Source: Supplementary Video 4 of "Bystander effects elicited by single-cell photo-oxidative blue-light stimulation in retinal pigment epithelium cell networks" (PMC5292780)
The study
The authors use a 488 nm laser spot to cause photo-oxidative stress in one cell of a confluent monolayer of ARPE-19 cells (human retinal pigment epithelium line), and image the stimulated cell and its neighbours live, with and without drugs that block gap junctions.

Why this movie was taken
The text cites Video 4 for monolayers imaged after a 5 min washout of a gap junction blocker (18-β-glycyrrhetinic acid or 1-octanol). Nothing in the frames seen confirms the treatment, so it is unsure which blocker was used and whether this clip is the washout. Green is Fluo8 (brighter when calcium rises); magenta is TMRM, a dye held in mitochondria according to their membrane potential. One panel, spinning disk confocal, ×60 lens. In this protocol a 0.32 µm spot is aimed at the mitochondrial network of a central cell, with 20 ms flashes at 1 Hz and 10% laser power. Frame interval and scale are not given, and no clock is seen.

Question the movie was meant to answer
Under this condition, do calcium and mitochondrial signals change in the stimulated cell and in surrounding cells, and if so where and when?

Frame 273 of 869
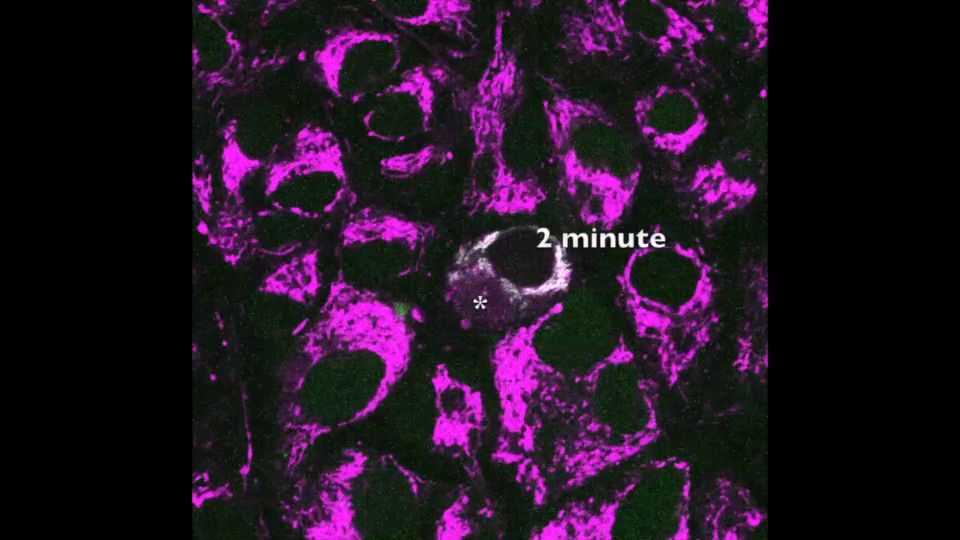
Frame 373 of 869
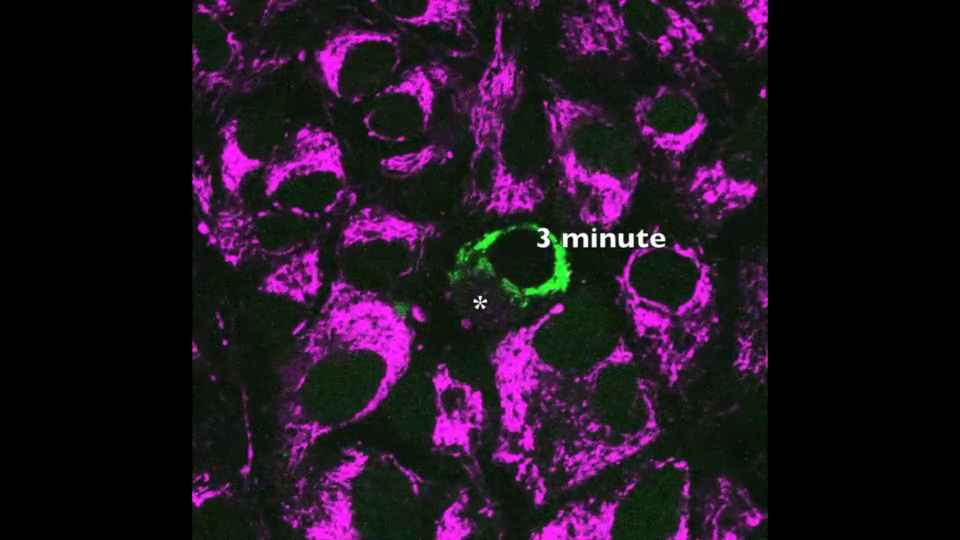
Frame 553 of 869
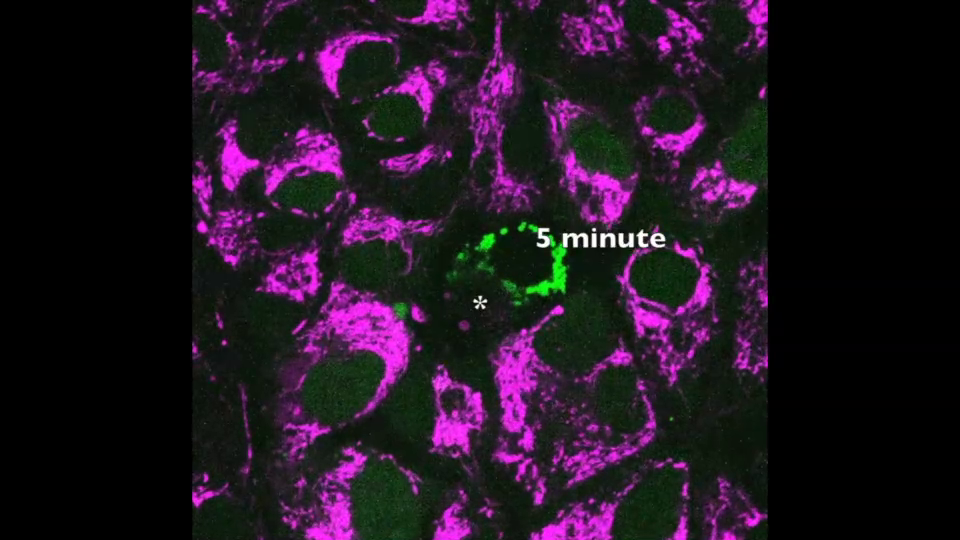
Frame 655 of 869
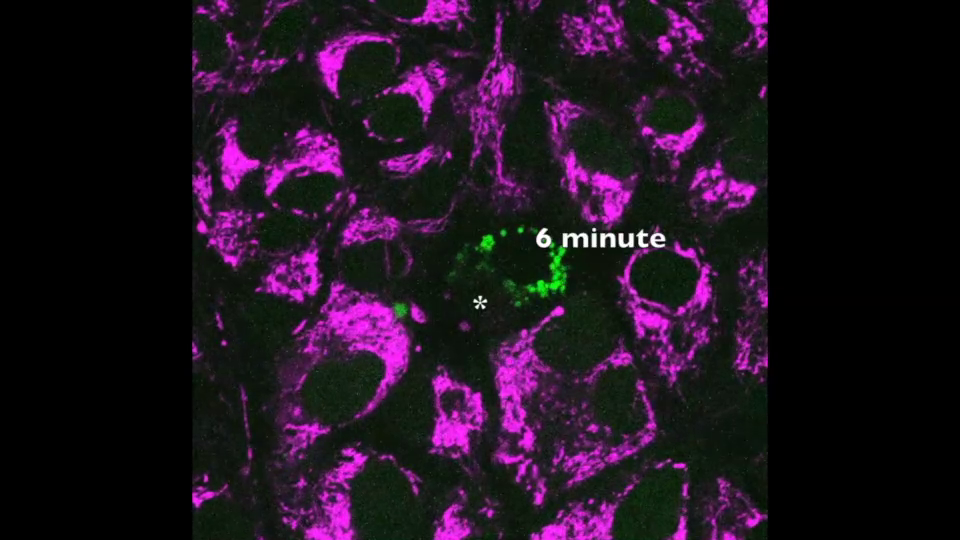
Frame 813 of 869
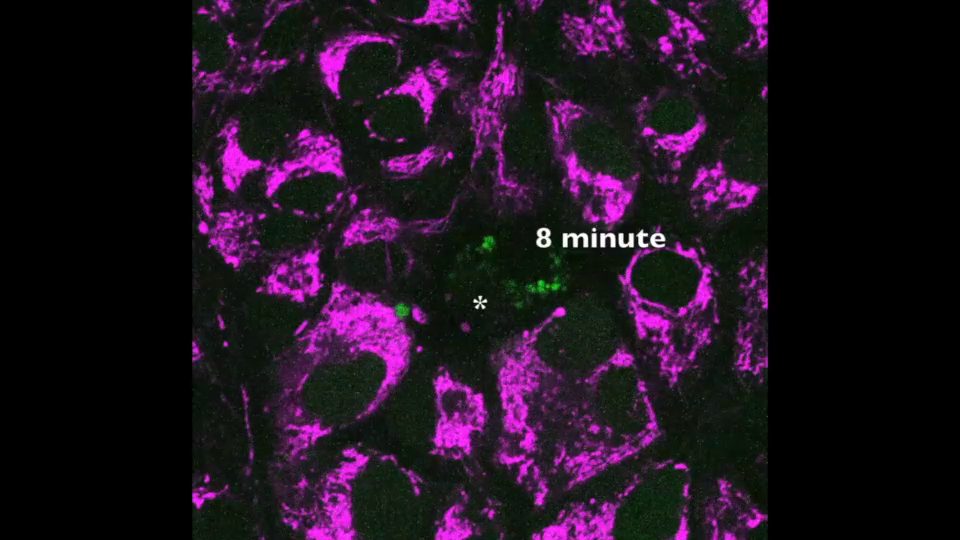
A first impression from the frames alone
Sudden reversible depolarisation of one neighbour just before the calcium wave. Frames: at 472 this neighbour's mitochondria are dimmer with TMRM haze over its nucleus, and by 497-521 they have recovered. Earlier measurement in the notes gives about a quarter lost at frame 467 and regained by about 501, with no calcium change. Inference: synchronous release and re-uptake argues against focus drift and suggests a brief, cell-wide pore opening or ion conductance. It precedes the edge cell's calcium rise at 487, so it could be an early bystander response that calcium imaging alone misses. One event cannot show causation.

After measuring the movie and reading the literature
Single cells' mitochondria briefly lose dye, then recover
In three films of retinal pigment cells with one cell stressed by a laser spot, seven other cells or cell patches suddenly lost part of their mitochondrial dye signal and regained it within about a minute; what triggers this is untested, and calcium, measurable in two of them, did not clearly rise.

What cannot be tested comes first: no unstimulated movie with the dye, no light-dose series and no drug test is available, so the cause of these events is open.

The event itself is real. A cell left of the stimulated one brightens in the TMRM channel for one sampled frame (467), loses about 29% of its mitochondrial signal by 481-491 while haze spreads through cytoplasm and nucleus, and regains nearly all by 501-511. The flash appears in 15 of 15 sub-blocks of its mitochondrial cap and the loss in 12 of 15. Another bright cell further left does not change. Nuclear green is flat; green over the cap rises only about 1.5 units. The opening flash, missed by the first reader, is what dye leaving a self-quenched store should give (inference; 200 nM TMRM).

The proposed link to the calcium wave is disfavoured. The wave is first seen at the right edge and runs mainly left, reaching this cell about 70 frames after its flash; cells near the flicker cell do not fire first. Onset does also correlate with distance from the target, so a part played by the target in the wave stays open. A second cell, at the far left edge, flickers at frame 669, after the wave.

It is not a one-off: 7 cells or patches in 3 of 4 movies with a mitochondrial dye. Video 8 has four that recover: A (131, 154, 77, back to about 125), B (120, 135, 78, 120), C (120, 72, 115) and E (118, 81, 110); a fifth, D, recovers only partly. Video 7 has one (99, 109, 74, 93, later about 100). The opening brightening shows in 5 of 7. Video 3 gave none confirmed, with one hit unchecked. The magenta dye of Videos 7 and 8 is not confirmed as TMRM.

The best reading is reversible flickering of mitochondrial potential, already described in illuminated TMRM-loaded myotubes (PMC4244163). New here are its extent over most of one cell's mitochondria and its setting, a monolayer with one stressed cell. Imaging light, a signal from the target and the blocker all remain possible. A link to nuclear CellRox rests on one measured nucleus and may be nuclear movement.

Fig 4 and Supp Fig 3 show slow potential changes, not these events; supplement page 4 was not viewed as an image. Video 4's field matches Fig 4a's 100 uM bGA row, not washout, so its treatment is unsure.

Decisive test: flickers per cell with and without the spot, at several imaging-light doses, with cyclosporin A and antioxidants.

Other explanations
1. Focus drift or bad frame: against, only one cell changes, with flash, haze and re-uptake. About 0.02.
2. Fluo8 bleed-through or calcium uptake: nuclear green flat; the small cap green rise (about 1.5 units) is far below the 20-70 unit red changes. About 0.03.
3. Imaging-light flicker independent of the target: for, known with TMRM (PMC4244163), scattered and late events, one at the far field edge; against, the authors state imaging alone changed neither ROS nor TMRM, without showing data at this time resolution. About 0.45. Untested.
4. Bystander signal from the target: for, coarse traces in Video 7 show regions about 90 px from the target falling (80 to 42) and recovering (84) early, frames about 49-121; source reports ROS spread; against, no unstimulated comparison and no distance order established. About 0.35. Untested.
5. Gap-junction blocker effect on mitochondria: for, this field matches the 100 uM bGA row; against, Video 7, cited without blocker, has a case (1 of 7). About 0.2; may combine with 3 or 4.
6. Trigger of the calcium wave: disfavoured. About 0.07.

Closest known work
Nearest, opened (passages): PMC4244163, reversible TMRM flickers in mouse myotubes under imaging light, attributed to transient pore opening. Same: abrupt, reversible, illuminated TMRM. Differs: domains of about 6 um2, 30 nM non-quenching dye, no stressed neighbour. Left as new: flickers over most of a cell's mitochondria, in unstimulated cells of an RPE monolayer holding one laser-stressed cell.
PMC3587568 (opened, passages): neurons; uncoupler moves TMRM to cytosol with unquenching and rising whole-cell fluorescence; calcium-unrelated oscillations at micromolar dye. Same: dye release and unquenching. Differs: neurons, high dye.
PMC5292780 (source, opened): slow changes only, as above.
Abstracts only: PMC9146742 (model of pore openings under TMRM photon stress, cardiomyocytes); PMC2813265 and PMC7519669 (network-wide collapse by ROS-induced ROS release, heart models); PMC3473031 (calcium-independent potential loss in endothelium).
Five searches gave no report of brief reversible depolarisation in bystander RPE cells.

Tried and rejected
Focus drift, gain, duplicate or spliced frames: rejected. Cause of the wave: disfavoured, though onset also correlates with distance from target (+0.44). Tile scans found the known event (positive control) and the left-edge event; most of the largest hits were minute labels, the asterisk or the dying target. Video 8 region F overlaps label fades and is not counted; D recovers only partly (85 to 52 to 77) and is not counted. Video 7 near-target regions were only sampled every 24 frames and are not counted. Video 3: the traced hit (540,420) did not recover; (420,180) at frame 251 scored -28% with 96% recovery but was not inspected. CellRox link: narrowed, see novel_case. Not runnable: rate against distance, unstimulated control, light dose, drugs.

